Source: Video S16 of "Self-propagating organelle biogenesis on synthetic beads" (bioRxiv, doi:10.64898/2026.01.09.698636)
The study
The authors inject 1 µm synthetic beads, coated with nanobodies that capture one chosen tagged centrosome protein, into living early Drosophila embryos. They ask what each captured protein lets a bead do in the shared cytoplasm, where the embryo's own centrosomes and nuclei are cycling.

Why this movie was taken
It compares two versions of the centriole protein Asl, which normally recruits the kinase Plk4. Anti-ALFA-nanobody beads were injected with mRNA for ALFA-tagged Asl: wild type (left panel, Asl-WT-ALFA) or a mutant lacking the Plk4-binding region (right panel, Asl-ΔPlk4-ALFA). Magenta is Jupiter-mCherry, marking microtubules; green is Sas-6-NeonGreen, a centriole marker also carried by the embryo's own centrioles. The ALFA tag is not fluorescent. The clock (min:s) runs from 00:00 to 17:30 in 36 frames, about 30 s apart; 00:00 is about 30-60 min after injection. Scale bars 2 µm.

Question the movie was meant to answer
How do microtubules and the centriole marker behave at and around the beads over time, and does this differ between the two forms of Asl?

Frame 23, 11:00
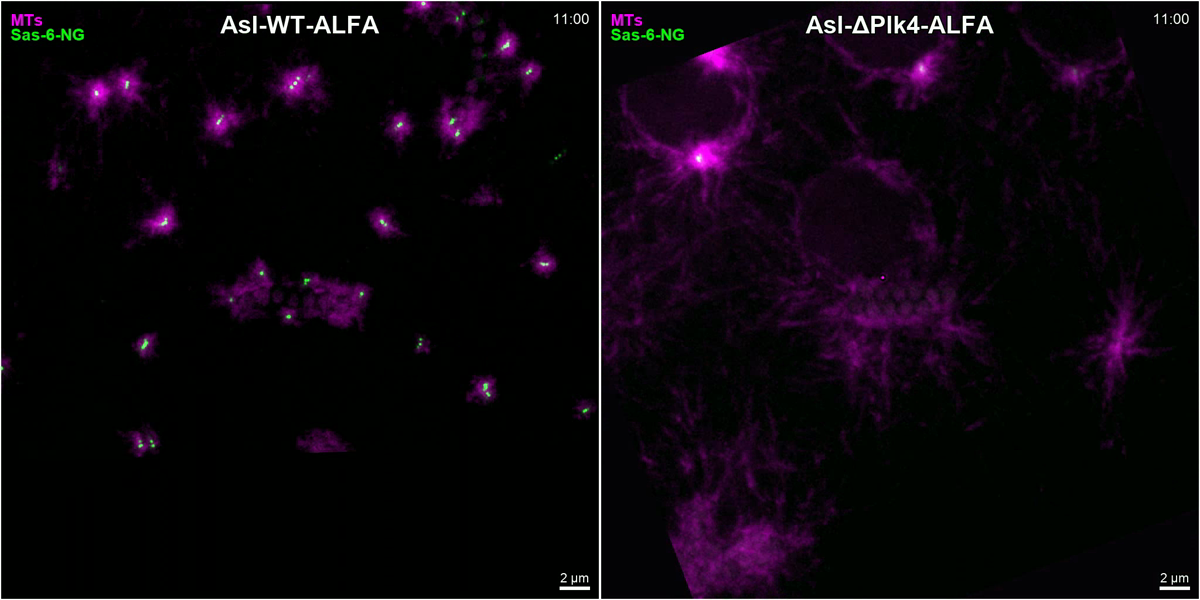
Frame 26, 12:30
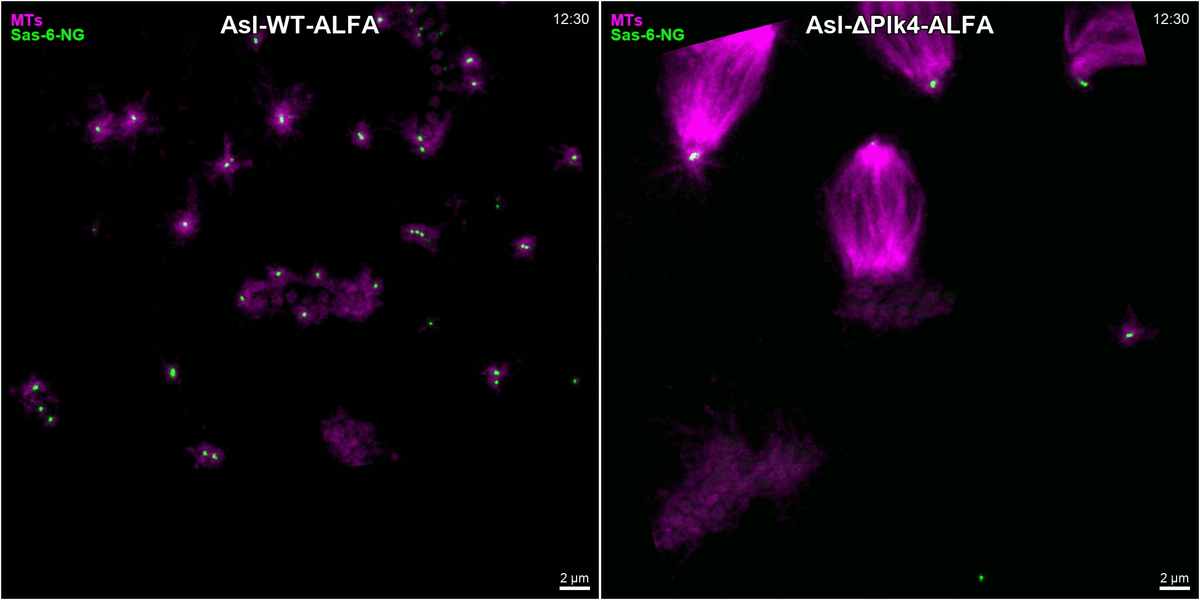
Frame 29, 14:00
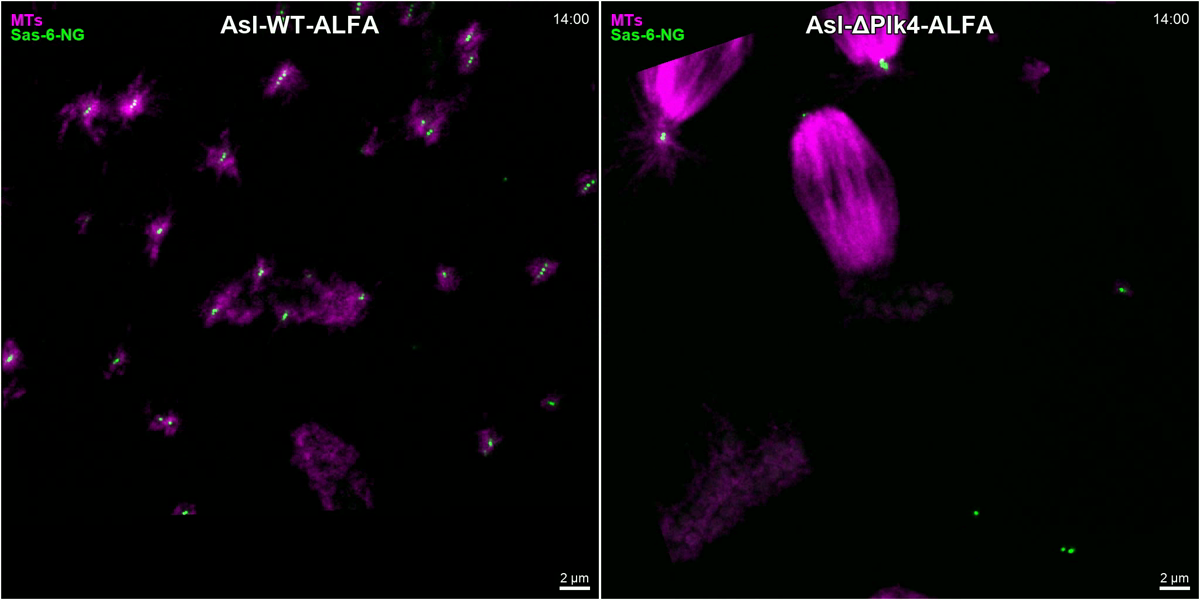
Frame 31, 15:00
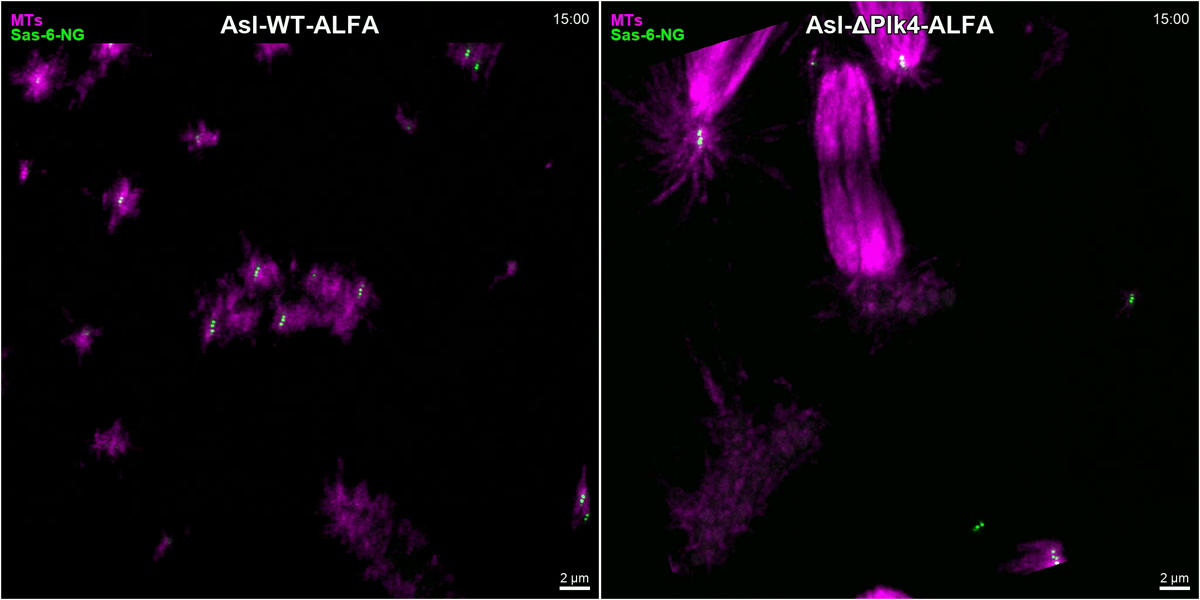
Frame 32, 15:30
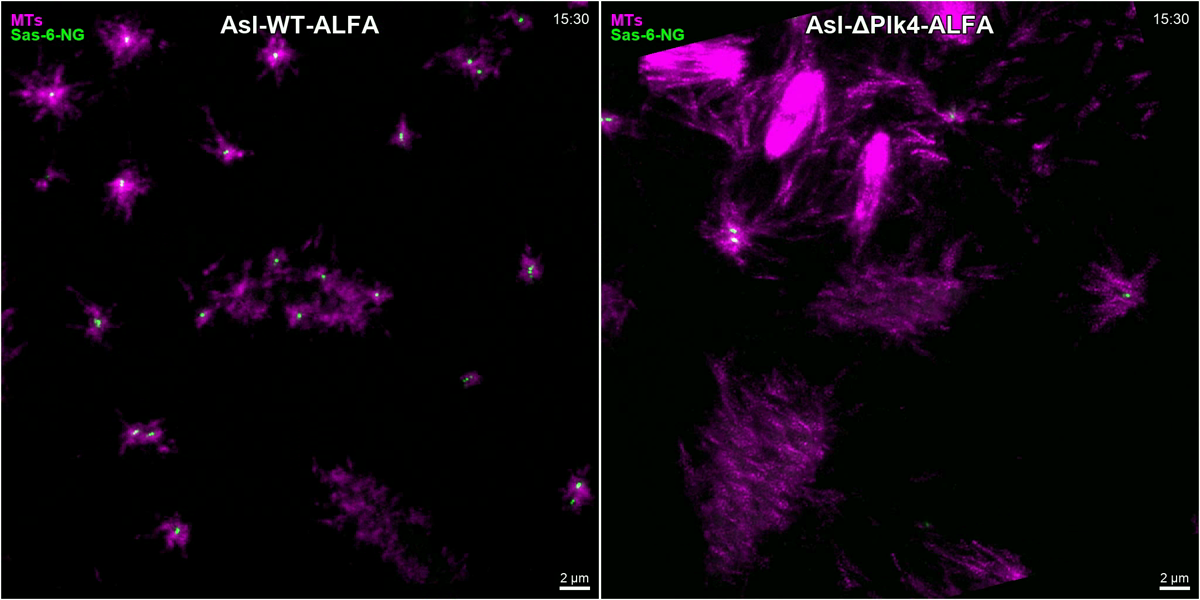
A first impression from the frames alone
A spindle builds a broad pole without visible Sas-6 against mutant-Asl beads and still reaches anaphase. Seen: fibres fill the adjoining nucleus at 12:00 and form a bipolar spindle by 12:30. The pole on the beads is several micrometres wide with no Sas-6 focus. The opposite pole is tapered, with Sas-6. By 15:00 the spindle has lengthened and split into two half-spindles, with the broad pole still against the beads. Known: spindle poles can also form from chromatin without centrosomes. Inference: a bead surface carrying Asl, unable to bind Plk4, may substitute for one centrosome, its pole shape set by the extended surface. Against this, the pole persists at 13:30-14:00 when the bead halo is very weak, so beads may template the pole without sustaining it, or may only be neighbours.

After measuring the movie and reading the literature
One spindle pole begins beside mutant-Asl beads
In one fly embryo, one nucleus with a single visible centrosome built a division spindle whose other end began beside a raft of beads carrying mutant Asl, but whether the beads made that end is untested, and the same study already shows bead-made poles and broad bead-free ones.

Cause is untested here: the movie offers 1 of 1 bead-contacting spindle, in one embryo, with no inert-bead control, chromosome marker or PCM marker.

What is seen: in the Asl-dPlk4 embryo a nucleus lies between one Sas-6-positive centrosome and the central bead raft, whose interphase aster meets it by 09:30-10:00. Fibres fill the nucleus at 12:00, a bipolar spindle is present at 12:30 and it has split into two half-spindles by 15:00. The bead-side pole shows no Sas-6 focus: maximum 16-22, against 145-255 at the other pole in frames 26-30. In frames 24-25 the known centrosome is undetected too, so those frames say nothing.

The first reader's broad pole is real at 12:30 (3.4 um versus 2.3 um), but from 13:00 to 14:30 the two ends are similar, with the order depending on threshold; at 15:00 the bead-side end is flat again. The pole also leaves the beads: the median gap is 0.3 um at 12:30, 1.1-1.6 um from 13:30 to 14:30 and 0.5 um at 15:00. Bead microtubules shrink meanwhile, but they do so at a spindle-free cluster as well, and display scaling contributes.

Did the beads make the pole? At 11:30 the nuclear rim is brightest on the bead side, but not at 10:30 or 11:00, and the sampled band may include bead halo. The paper's finding that these beads recruit Ana1, Spd-2 and Polo makes a contribution plausible. Against it, 2 of 2 arrow-marked one-centrosome spindles in the first mitosis of the Plk4 RNAi movie have broad, centriole-free ends away from beads and still elongate, and one cropped spindle in the present embryo has a blunt Sas-6-free pole with no bead seen at it. These meet the first reader's refuting condition for shape as evidence. A pole opposite the only centrosome would fall beside the raft anyway. I favour a bead contribution to starting and placing this pole at 55%, bystander beads 35%, hidden centrosome 10%.

The source paper already reports beads forming spindle poles, including with Plk4 depleted, for Sas-6/Ana2 beads, and pictures a spindle drawn towards a Spd-2 bead. I found no mention for Asl-dPlk4 beads. Nearest other opened work has Sas-6/Ana2 particles forming poles in fly embryos. What remains new is a single instance with another captured protein and a raft. Scoring bead-contacting against non-contacting one-centrosome spindles, with inert beads, would decide it.

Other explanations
(a) Chromatin-built pole, beads bystanders: about 35%. For: in S15, 2 of 2 arrow-marked one-centrosome spindles in the first mitosis have wide centriole-free ends away from beads and still elongate. In this embryo a lower-right spindle, frames 2-6, has a blunt visible pole without Sas-6 (maximum 19-26 versus 236-255 at its neighbour) and no bead seen at it, but its other end is cut by the image edge, so n = 1 and incomplete. Against: the pole starts on the bead face of the nucleus; but a pole opposite the only centrosome would also lie there, so geometry alone does not decide.
(b) A hidden native centrosome at the bead pole: about 10%. For: imaged depth of the movie is unknown (the projection statement I found concerns image analysis), and Sas-6 detection missed the known centrosome at frames 24-25. Against: nothing at the bead pole in frames 26-30, when the other is bright, and no astral focus there. A lone centrosome seen to the right stays about 14 um or more away in the frames listed (distance worked out).
(c) Display or threshold artefact: explains part of the width and gap values and the 13:30 fading, not the existence of the spindle.

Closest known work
Nearest: the source preprint 10.64898/2026.01.09.698636 (passages and Figs 3, 5, S8 opened). Same: beads at spindle poles, also with Plk4 depleted. Different: Sas-6/Ana2 beads, singly, rather than an Asl-dPlk4 raft.
Nearest other paper: PMC7328145 (opened, passages read): Sas-6/Ana2 particles in Drosophila embryos, not centrioles, compete with centrosomes to form spindle poles. Different: protein particles, not Asl on beads.
PMC9910410 (opened, passages read): in D. ananassae parthenogenetic embryos, monastral bipolar spindles enter anaphase while anastral ones do not. Same: one microtubule centre suffices for anaphase. Different: no beads, first mitosis.
PMC3246454 (abstract only): RCC1 beads induce spindles in Xenopus extract; they mimic chromatin, not a pole.
Left as new: one instance with the Asl-dPlk4 protein and a multi-bead raft.

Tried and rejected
Pole kept broad by the raft throughout: not supported, since end widths become similar. Continuous bead contact: not supported. Clear reversal to a narrower bead pole: my earlier wording, withdrawn because threshold 70 does not show it at 14:00. Bead-halo loss as specific to the pole: withdrawn, since a spindle-free cluster also declines. First width run clipped at y=110 and was redone. Frame 23 dot as Sas-6: rejected. Duplicate frames 22-33: none, differences 4.3-15.5. S17 and S18 as repeats: no microtubule channel. No inert-bead movie was opened.

